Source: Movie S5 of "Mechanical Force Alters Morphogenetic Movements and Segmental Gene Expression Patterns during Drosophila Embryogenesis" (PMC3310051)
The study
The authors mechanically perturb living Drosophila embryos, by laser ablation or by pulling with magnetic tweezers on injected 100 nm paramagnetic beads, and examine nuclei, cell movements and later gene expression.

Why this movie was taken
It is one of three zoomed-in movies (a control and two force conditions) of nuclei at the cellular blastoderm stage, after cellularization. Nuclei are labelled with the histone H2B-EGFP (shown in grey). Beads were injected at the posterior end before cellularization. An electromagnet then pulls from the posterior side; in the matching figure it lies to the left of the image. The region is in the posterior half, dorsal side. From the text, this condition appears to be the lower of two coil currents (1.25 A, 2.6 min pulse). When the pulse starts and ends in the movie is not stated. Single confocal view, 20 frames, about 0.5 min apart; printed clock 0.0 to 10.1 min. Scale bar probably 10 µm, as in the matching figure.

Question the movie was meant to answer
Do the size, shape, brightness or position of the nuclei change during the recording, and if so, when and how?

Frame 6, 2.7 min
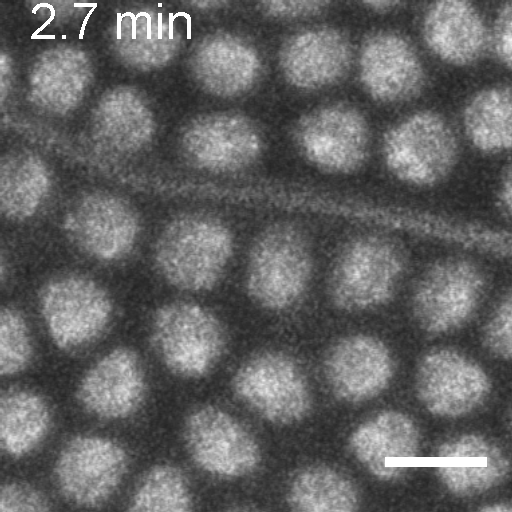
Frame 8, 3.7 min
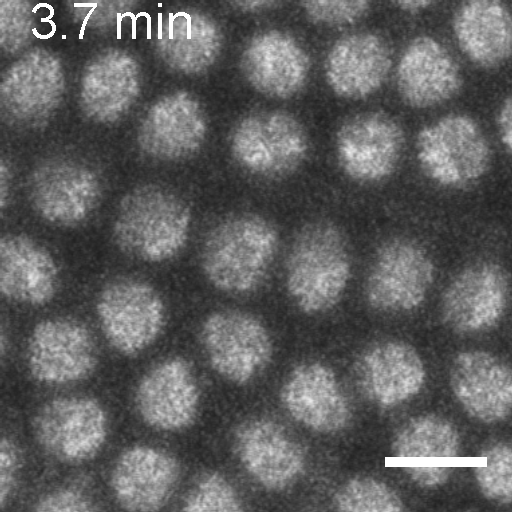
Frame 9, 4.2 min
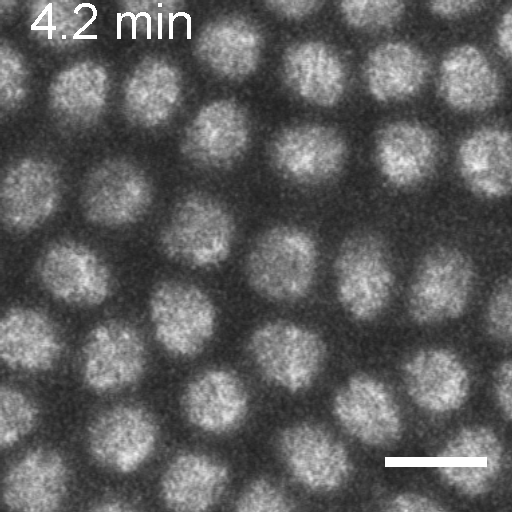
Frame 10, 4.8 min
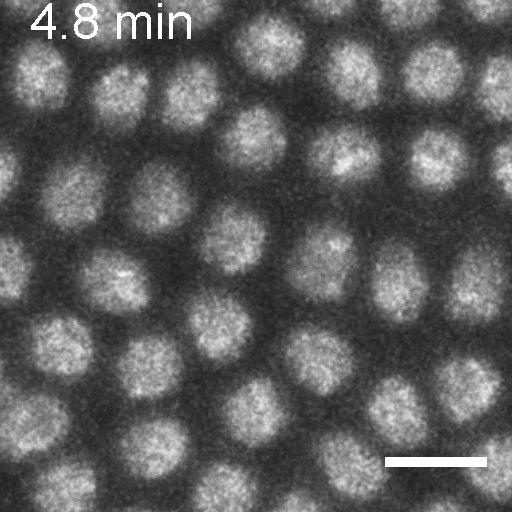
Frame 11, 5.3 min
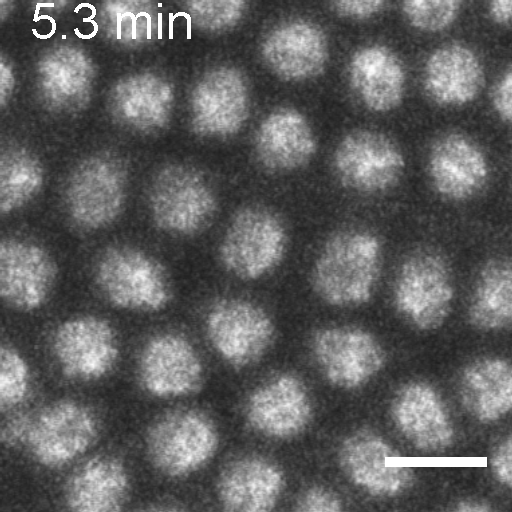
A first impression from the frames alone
Two-minute displacement burst directed against the magnetic pull. Seen: the epithelium carries its nuclei about 13 µm between 3.2 and 5.3 min, peaking at 7-10 µm/min against 1-2 µm/min before and after, with neighbours kept. The direction is opposite to the magnet. Known: dorsal posterior tissue moves anteriorly in germband extension, at a comparable peak speed, but its fast phase lasts much longer. Inference: the burst resembles the pulse in duration, so beads drawn posteriorly may drive a return flow of yolk or cytoplasm, the embryo may slip, or pulling may briefly trigger tissue movement. The direction makes simple dragging unlikely.

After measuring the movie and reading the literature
Magnet pulse sends surface cells the other way
In both fly embryos shown under a magnet's pull, every surface nucleus tracked moved away from the magnet (about 13 µm in two minutes in this one); the paper plots the displacement but its text was not found to say that it runs against the pull, and the cause is untested.

What cannot be tested comes first. These movies show neither beads, yolk, embryo outline nor magnet tip, and none has the magnet moved or the current on without beads. The cause therefore stays open.

The burst is real. In S5 all 12 nuclei linked through frames 7-11 moved right, 13.1 µm in about two minutes with a peak of 8.6 µm/min, against 0.9-2.4 before and at most about 2 after. The figure caption places the magnet on the left, so the nuclei move away from it. Neighbours stay together.

It is very likely tied to the pulse. In S4, 22 of 22 nuclei also move right, then 21 of 21 return. One bead control shows no burst, though it is sampled only every 2.4 min. The fit in time is imperfect: the S5 burst begins about a minute after the shaded onset and outlasts the shading. S5 was already accelerating and never recoils, so natural anterior movement probably adds to it.

How the pulse acts is unsettled. In S5 the sheet shortens axially by about 11% over frames 6-10, and a bent bright line stays within about 2 µm axially while nuclei travel about 20 µm; a scan without the earlier hand-drawn corridor agrees. If the line is a vitelline crease, the tissue slid beneath its envelope. That identity is unproven. S4 speaks against a general deformation story: it lengthens slightly and recoils almost as a rigid block, so slip is not excluded there. The setup photograph appears to show the magnet tip at the embryo end, so a mechanical push is nearly as credible as a return movement.

Opposite motion would not need a new principle. A later study pulled one side of the embryo with a ferrofluid droplet and saw the other side move, apparently in one rotational sense.

The source paper already plots this displacement with the pulse shaded; its curves match my tracks. Its text describes displacement and long-range transmission. In the passages read I found no statement that movement runs away from the magnet. Figures 5 and S8 show later gene expression only; the calibration supplement was unavailable.

What remains is modest: in 2 of 2 force movies, 'pulled by the magnet' is not what the nuclei do. Tracking beads, yolk and outline together, with the magnet on alternate sides and a no-bead current control, would decide why.

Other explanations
1. The electromagnet pushes the embryo end, by contact or by lengthening as it warms: about 0.3. For: direction; recoil in S4; S5 shortening from the magnet side; the inset photo of Fig. 2A appears to show the tip touching or nearly touching the embryo end (by eye). Against: S4 lengthens slightly; no contact is stated for these movies.

2. Whole-embryo or mount slip: about 0.17 (raised after). For: S4 outward and return motion is nearly rigid. Against, in S5 only: strain and the near-stationary line. S4 has no such line, so slip is not excluded there. If the line is a tape or coverslip feature, it does not exclude slip in S5 either.

3. Natural germband extension or midgut movement as cause of the burst: about 0.12. For: same direction, acceleration before the burst and movement after it, and unperturbed Fig. S1B reaches roughly 5 µm/min late. Against: abrupt stop, S4 reversal. It probably supplies the background.

4. Focus change: below 0.05 for the displacement; it may contribute to line fading and apparent area change.

5. Direct local dragging: contradicted by direction in 2 of 2 force movies, if the caption's magnet side is right.

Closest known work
Nearest: PMC10584372 (opened). Ferrofluid pulling in Drosophila embryos moves cells on the opposite side too, in what appears to be one coherent rotational sense, limited by geometry. Same: remote embryo-wide displacement, which would carry far-side cells the opposite way. Differs: a visible local droplet, no 100 nm beads.
What is left as new: only that in this 2012 experiment the imaged nuclei move away from the magnet in 2 of 2 force movies; the mechanism is not new and not shown here.

PMC6509404 (opened in passages): one magnetic bead pulled for 65 s in the blastoderm; viscoelastic sheet with friction on the vitelline envelope; fields with drift independent of pulling were excluded. No reverse motion in the passages read.

Abstract openings only: PMC4636290 (endoderm pull on germband), PMC5264015 (magnetic liposomes), PMC10645513 (cortex-driven bulk flow).

Source PMC3310051, opened.

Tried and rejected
- First registration failed on a library argument; replaced by template matching.
- Straight-line ridge detection locked onto nuclei, as did the unconstrained late trace; those late values were discarded.
- Hand-corridor trace superseded by a corridor-free shift scan, which agrees on 0-20 px.
- S2 late frames matched poorly (0.4-0.6) at the search limit; not used for speed.
- Axial shortening as a general sign of force: rejected, S4 lengthens slightly.
- Dimming beside the line (0.92 early, 0.86 late, in different nuclei) fits a stationary feature but is weak: some nuclei just above the line are also dim (0.93-0.95), and focus could contribute.
- Searches found no closer case than PMC10584372.

